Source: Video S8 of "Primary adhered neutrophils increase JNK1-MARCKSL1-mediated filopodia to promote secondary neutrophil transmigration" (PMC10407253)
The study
The authors add human neutrophils to cultured human endothelial cells inflamed with TNFα, and use live imaging and biosensors to test which signals in the endothelial cells respond to neutrophils and what those signals do in neutrophil adhesion and transmigration.

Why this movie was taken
It is part of a set following kinase activity in single endothelial cells while neutrophils are present. Blood outgrowth endothelial cells (BOECs) stably express two kinase translocation reporters: ERK-KTR (mNeonGreen, left panel) and Akt-KTR (mTurquoise2, right panel), both shown in grey. Each reporter moves from nucleus to cytoplasm when its kinase becomes more active, so the cytoplasm/nucleus ratio is the readout. The middle panel is the brightfield (widefield) view, in which neutrophils can be seen. Cells had TNFα overnight and were starved for 4 h. Confocal time-lapse, one frame about every 30 s for about 15 min (clock in min:sec); neutrophils added after about 2 to 2.5 min. Scale bar 20 µm.

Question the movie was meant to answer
Does the distribution of either reporter between nucleus and cytoplasm change in the endothelial cell once neutrophils are present, and if so when?

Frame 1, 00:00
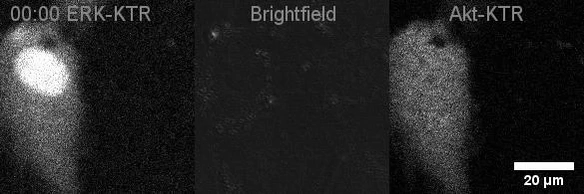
The system is a TNFα-inflamed endothelial cell carrying two kinase reporters, filmed before it meets neutrophils. In inflamed endothelium, TNFα is known to raise adhesion molecules such as ICAM-1, VCAM-1 and E-selectin, which capture neutrophils. Receptor clustering, or mediators the neutrophils release, could then signal into the endothelial cell. ERK and Akt are two candidate pathways: when either kinase phosphorylates its KTR, import into the nucleus weakens and export wins, so the reporter shifts to the cytoplasm within minutes. Dephosphorylation reverses this.

At rest, this cell has low ERK activity, as expected after 4 h of starvation: ERK-KTR is packed into the oval nucleus, with only a dim cytoplasmic pool. The nuclear signal is close to saturated, so a small early loss could be missed. Akt-KTR is spread almost evenly, with no nucleus standing out, which suggests intermediate basal Akt activity, although the two reporters' ratios cannot be compared directly as kinase activities. A small spot beside the nucleus excludes both reporters and is probably a vacuole.

No neutrophils are recognisable in brightfield, only faint granules, probably from the endothelial layer. The surrounding area lacks reporter signal, so any neighbouring cells there express too little to read. This is the baseline for any neutrophil response.

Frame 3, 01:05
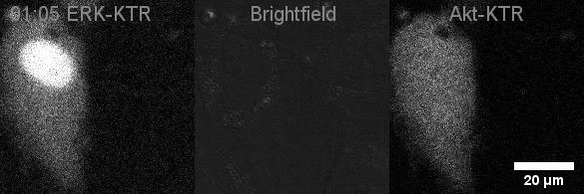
The endothelial cell holds its resting kinase state: neither reporter visibly changes compartment over this minute, before neutrophils are due to be added. ERK-KTR stays concentrated in the nucleus over a dim cytoplasm, and Akt-KTR remains so evenly spread that the nucleus still cannot be picked out. Since KTRs shuttle continuously, a steady pattern means import and export are balanced, with kinase and phosphatase activity probably constant too. Imaging itself has therefore not provoked an obvious response, although the near-saturated nuclear ERK-KTR could hide a small one.

The nucleus, the vacuole-like spot, the cell edge and the brightfield granules all shift together by a few micrometres, so this is field drift rather than cell migration. No recognisable neutrophil has arrived. The stable stretch gives a short reference against which a later shift can be judged, but the addition of medium with the neutrophils could itself be a stimulus.

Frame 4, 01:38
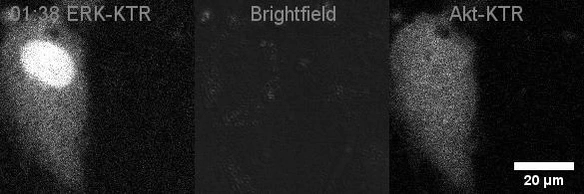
The endothelial cell is still at its resting set point, with neutrophils not yet due and none recognisable in brightfield. ERK-KTR remains packed in the nucleus over a dim cytoplasm, so ERK activity probably stays low. Akt-KTR still fills nucleus and cytoplasm about equally, which fits unchanged intermediate Akt activity. The ERK-KTR nucleus looks marginally fuller and brighter, but the cytoplasm does not dim in exchange. A slight change in focus therefore explains this better than extra nuclear import, and near-saturation prevents a finer reading.

A faint dark spot in Akt-KTR lies within the area that ERK-KTR marks as nucleus. It could be a nucleolus, which often excludes such reporters, but it is close to the noise and is not evidence of nuclear export. The baseline now spans about a minute and a half without a visible shift in either reporter, so any later redistribution would have to stand out against this steady balance.

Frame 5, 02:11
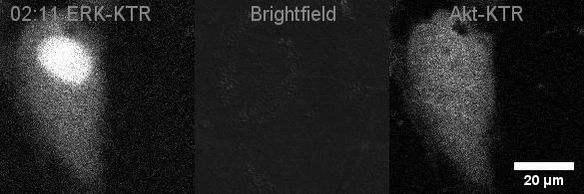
The endothelial cell still holds its resting kinase balance as the neutrophil addition window opens. ERK-KTR remains packed in the nucleus without a visible gain in the cytoplasm, so ERK activity is probably still low. Akt-KTR still fills both compartments about equally, with no sign of changed Akt activity.

The nucleus, the vacuole-like spot, the cell edges and the brightfield granules have all moved together by about 6 µm, so the field has shifted and the cell has not migrated. Pipetting in the neutrophils could have caused this, but drift began earlier and no recognisable neutrophil has arrived. The slightly softer nuclear border in ERK-KTR fits a small focus change better than export.

The faint dark spot in Akt-KTR seems to have travelled with the nucleus, which makes a real structure such as a nucleolus more likely than noise. Any mechanical disturbance so far has not visibly moved either reporter, although KTRs need minutes to respond.

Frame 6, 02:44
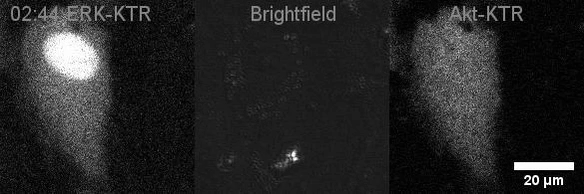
Neutrophils have now probably reached the endothelium. A bright, refractile body about 8 µm long, the right size for a neutrophil, appears in brightfield over the tapering end of the reporter cell, roughly 35 µm from its nucleus. A fainter body beside the cell may be a second one. One frame cannot show whether the first is firmly adherent or only settling, but if it touches the cell, ICAM-1 or VCAM-1 engagement could begin there.

The endothelial cell has not visibly answered. ERK-KTR remains packed in the nucleus, and its sharper, fuller border, along with a small shift of the whole field, fits a focus and stage change after addition better than lower ERK activity. Akt-KTR stays about even across both compartments. The dark spot in Akt-KTR is hard to see in this single noisy frame, but over the preceding frames it and a second spot kept the same places inside the nucleus, so nucleoli remain the likely reading. With contact at most about half a minute old, unchanged reporters do not yet argue against a response.

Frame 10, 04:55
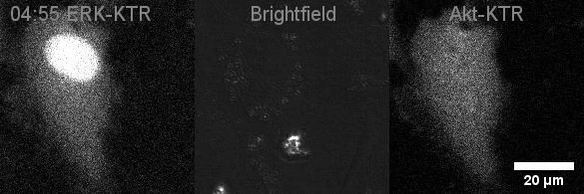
The neutrophil has attached and is actively probing the endothelial surface. Over about two minutes it stays near the margin of the reporter cell's tapering end, shifting only about 5 µm while its outline changes from elongated to rounded, then puts out short projections that retract or turn. A merely settling cell would not reshape like this, so firm adhesion is now likely, probably through β2 integrins on ICAM-1 with actin-driven protrusion. Nothing shows that it has crossed. The fainter body moves about 10 µm toward it and dims, but is too indistinct to identify. Another bright body, probably a second neutrophil, arrives outside the reporter cell.

The endothelial cell starts to move. Its nucleus, fixed relative to a neighbouring cell's granules before neutrophils appeared, creeps a little over 1 µm toward the taper, and thin, ragged fringes widen along its flanks in both reporters, probably spreading lamellae. Neutrophils, added medium or the cell's own motility could drive this.

ERK-KTR stays packed in the nucleus and Akt-KTR about even. Two minutes of probable contact have produced no obvious kinase response, though near-saturation could hide a small ERK change.

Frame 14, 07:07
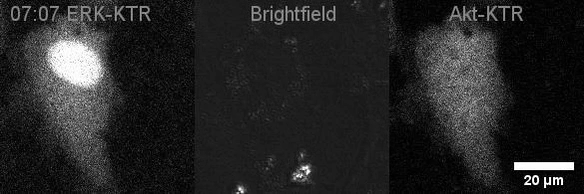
The neutrophil has switched from probing in place to crawling along the inflamed endothelium. It holds position for about half a minute, then travels roughly 9 µm toward the tip of the reporter cell's taper at about 5 to 6 µm/min. On the way it stretches crosswise, then gathers into a compact body with a small process on the trailing side, perhaps a retracting tail. Such integrin-dependent crawling often precedes a search for a junction, and its path does follow the reporter cell's margin, but no crossing is visible. The fainter body also moves several micrometres the same way, which makes a second, out-of-focus neutrophil more plausible than endothelial granules. The bright body at the field edge also approaches.

The endothelial cell moves in the same direction, more slowly: its nucleus advances another 1.4 µm or so toward the taper while a neighbouring cell's granules stay almost in place, so this is cell movement and not field drift. The shared direction need not mean that the neutrophil causes it.

ERK-KTR remains nuclear and Akt-KTR about even. After a little over four minutes of probable contact, neither pathway has clearly responded, though KTR shifts can take longer than this to become obvious and near-saturation could hide a small ERK change.

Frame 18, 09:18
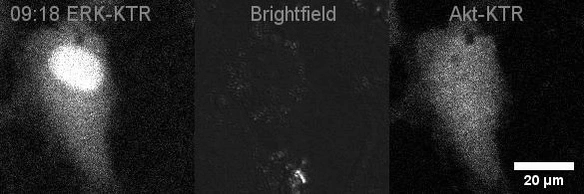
The neutrophil is still searching the inflamed endothelium and has not committed to a direction. Over about a minute it extends projections and shifts roughly 6 µm sideways, off the reporter cell's tapering margin, then returns over a similar time to near where it began. Neighbouring granules moved less than 2 µm, so this is active movement, probably integrin adhesion and actin protrusion sampling the surface or a junction. It ends looking smaller, but its far side now reaches the edge of the field, so this says nothing about flattening or crossing. The fainter body shifts out and back with it and could be part of the same cell. The other neutrophil leaves view.

The endothelial cell pushes its body into the taper. Its nucleus advances about 2.5 µm relative to the neighbour, with its vacuole-like spot and perinuclear granules moving the same way, at over 1 µm/min. The cytoplasm between nucleus and tip brightens in ERK-KTR and Akt-KTR together, while the flanks do not, as expected if cytoplasm moves forward and thickens there. Nuclear export would raise the cytoplasm all around the nucleus. ERK-KTR remains nuclear and Akt-KTR about even, so after about six and a half minutes of probable contact there is still no clear kinase response.

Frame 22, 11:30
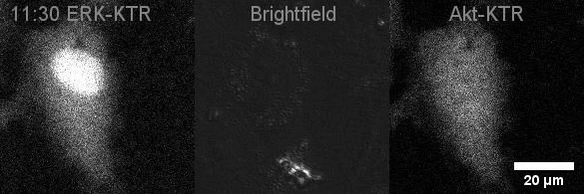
The neutrophil keeps probing one site on the inflamed endothelium instead of crawling on. It stretches diagonally, draws into a compact body with a thin projection away from the reporter cell, then by 11:30 extends to about 15 µm across the taper's margin. Net movement over the layer is only about 3 µm, back toward the nucleus. This cycle fits actin-driven protrusion around integrin-held attachment, probably sampling a junction, although no border is resolved. With the whole cell again in view, bright and large, nothing suggests passage beneath the endothelium. The fainter body stays close and loses definition, so it may be part of this cell.

The endothelial cell keeps advancing, its nucleus about 1.3 µm farther toward the taper, so the two cells draw slightly closer. The taper thickens in both reporters, and the dim fringe on the far flank narrows into an arm, perhaps a thin process still attached.

Neither reporter shows a shift that looks like signalling after nearly nine minutes of probable contact. ERK-KTR stays nuclear. The ERK-KTR cytoplasm between nucleus and tip peaks near 10:24, but Akt-KTR is raised there too and the flanks scarcely change, which fits cytoplasm moving forward better than ERK activation. A small ERK change could still be hidden by near-saturation.

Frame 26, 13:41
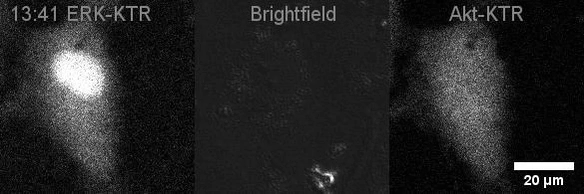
The neutrophil ends its long probing of one site and crawls again, off the tapering end of the reporter cell. It first broadens and pivots in place by 12:03. By 13:08 it has gathered into a small compact body and moved about 11 µm outward, roughly 10 µm/min with almost no field drift. It then spreads into a forked shape and shifts back about 3 µm. This extend-and-retract crawling fits integrin adhesion turnover with actin-driven protrusion. It now lies mostly just outside the reporter cell's edge, probably on a poorly expressing neighbour. No crossing is visible.

The fainter body shifts the same way before the bright one does and keeps a clear gap, so my last suggestion that it belongs to this cell is weaker, although an out-of-focus extension remains possible.

The endothelial cell slows. Its nucleus gains only about 1 µm more, while the taper's near margin swells outward by 2 to 3 µm on the side where the neutrophil left, as cytoplasm continues to fill it.

ERK-KTR stays nuclear and Akt-KTR about even after about eleven minutes near neutrophils. Neither pathway has visibly responded, within the limit set by near-saturation, and contact may now be lessening.

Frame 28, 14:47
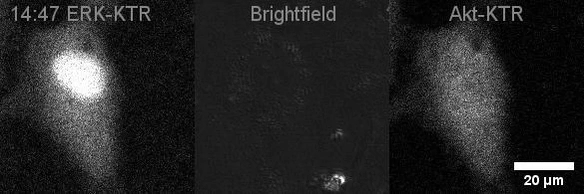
The neutrophil stays motile but draws itself in just outside the reporter cell's tapering edge. By 14:14 its forked front has shifted about 3 µm farther from that edge, with a faint lobe reaching toward the dimmer body. By 14:47 it is a compact, granular body in nearly the same place, so the lobe has probably retracted in another actin-driven probing cycle. It remains bright, with no sign of crossing. The dimmer body moves about 5 µm the other way, which favours a separate, out-of-focus neutrophil, although the brief lobe leaves a link possible.

The endothelial cell has stopped advancing: its nucleus holds its place, 7 to 8 µm nearer the taper than when the neutrophil appeared. ERK-KTR remains nuclear and Akt-KTR about even twelve minutes on. The taper-side cytoplasm is still brighter than at the start, more so in Akt-KTR, but the flanks are dimmer, so cytoplasm has redistributed without clear nuclear export. Adhesion and crawling therefore caused no obvious ERK or Akt response here, although Akt-KTR could miss a weak one and near-saturated ERK-KTR a small one. The neutrophil's hold may rest on adhesion molecules already displayed. Endothelial RhoA is an unlikely substitute at this stage, since in other endothelium it rose locally only late in diapedesis, not during crawling (PMC4737874).

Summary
TNFα-inflamed endothelium displays adhesion molecules that hold neutrophils, and their engagement could signal into the endothelial cell. Here ERK and Akt activity are read from whether each KTR sits in the nucleus or cytoplasm. From 00:00 to 02:11, before neutrophils were recognisable, the starved endothelial cell kept ERK-KTR packed in the nucleus (low ERK activity) and Akt-KTR about even across both compartments (probably intermediate Akt activity), and the cell stayed in place.

A probable neutrophil appeared over the cell's tapering end at 02:44. By 04:55 it was changing shape and extending projections, so it had probably adhered firmly. It crawled toward the taper's tip by 07:07, probed back and forth until about 11:30, then moved outward and ended compact, just outside the reporter cell's edge, at 14:47. This behaviour fits integrin-held, actin-driven searching; no crossing was visible. Meanwhile the endothelial cell itself moved: from about 03:00 to 13:00 its nucleus advanced 7 to 8 µm toward the taper relative to a neighbour's granules, and cytoplasm filled the taper. ERK-KTR stayed nuclear and Akt-KTR about even throughout, so the cell moved and the neutrophil crawled without an obvious endothelial ERK or Akt response.

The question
No: neither reporter clearly changed compartment after neutrophils arrived, so there is no response time to give. The cytoplasm/nucleus ratio does rise on the taper side of the nucleus, for ERK-KTR from about 0.4 to a peak near 0.5 at 10:24, and for Akt-KTR from about 0.9 to 1.1. The flanks do not rise with it, and both reporters gain together where the cell body moves forward, so a shape change explains this better than kinase activity.

In a sister recording of the same reporters, added TNFα moved ERK-KTR strongly, with a ratio about 2.4 times higher by 11 minutes, but Akt-KTR only weakly. A large ERK response should therefore have been visible here, while a small one could hide in the near-saturated nucleus, and a modest Akt response cannot be excluded. No crossing was seen, so transmigration itself is untested. Other work found at least a twofold rise in phosphorylated ERK within 15 minutes of lymphocyte adhesion to brain endothelium (PMC5421301), so the result may depend on cell type, overnight TNFα or the few neutrophils here.

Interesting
1. The endothelial cell starts moving at about the time neutrophils are added, after two still minutes. Its nucleus, vacuole-like spot and perinuclear granules all shift toward the taper, and thin fringes spread along its flanks. The movement is fairly certain, its cause is open: neutrophils, fresh medium, a rupture of neighbouring contacts or chance. A medium-only addition, with a membrane marker, would separate these.

2. The neutrophil searches one cell margin for minutes without visibly crossing (04:55 to 11:30). It may be sampling a junction that stays closed. The probing is fairly certain, the junction is a guess. Labelling VE-cadherin and blocking β2 integrins or ICAM-1 would test this.

3. The starved cell seems to keep some Akt activity while ERK is low. TNFα or residual survival signalling could sustain Akt, but reporter affinity could also produce an even distribution, and unstimulated cells in the sister recording look similar. I am moderately sure of the pattern and unsure of its meaning. A PI3K or Akt inhibitor should drive Akt-KTR into the nucleus if the activity is real.

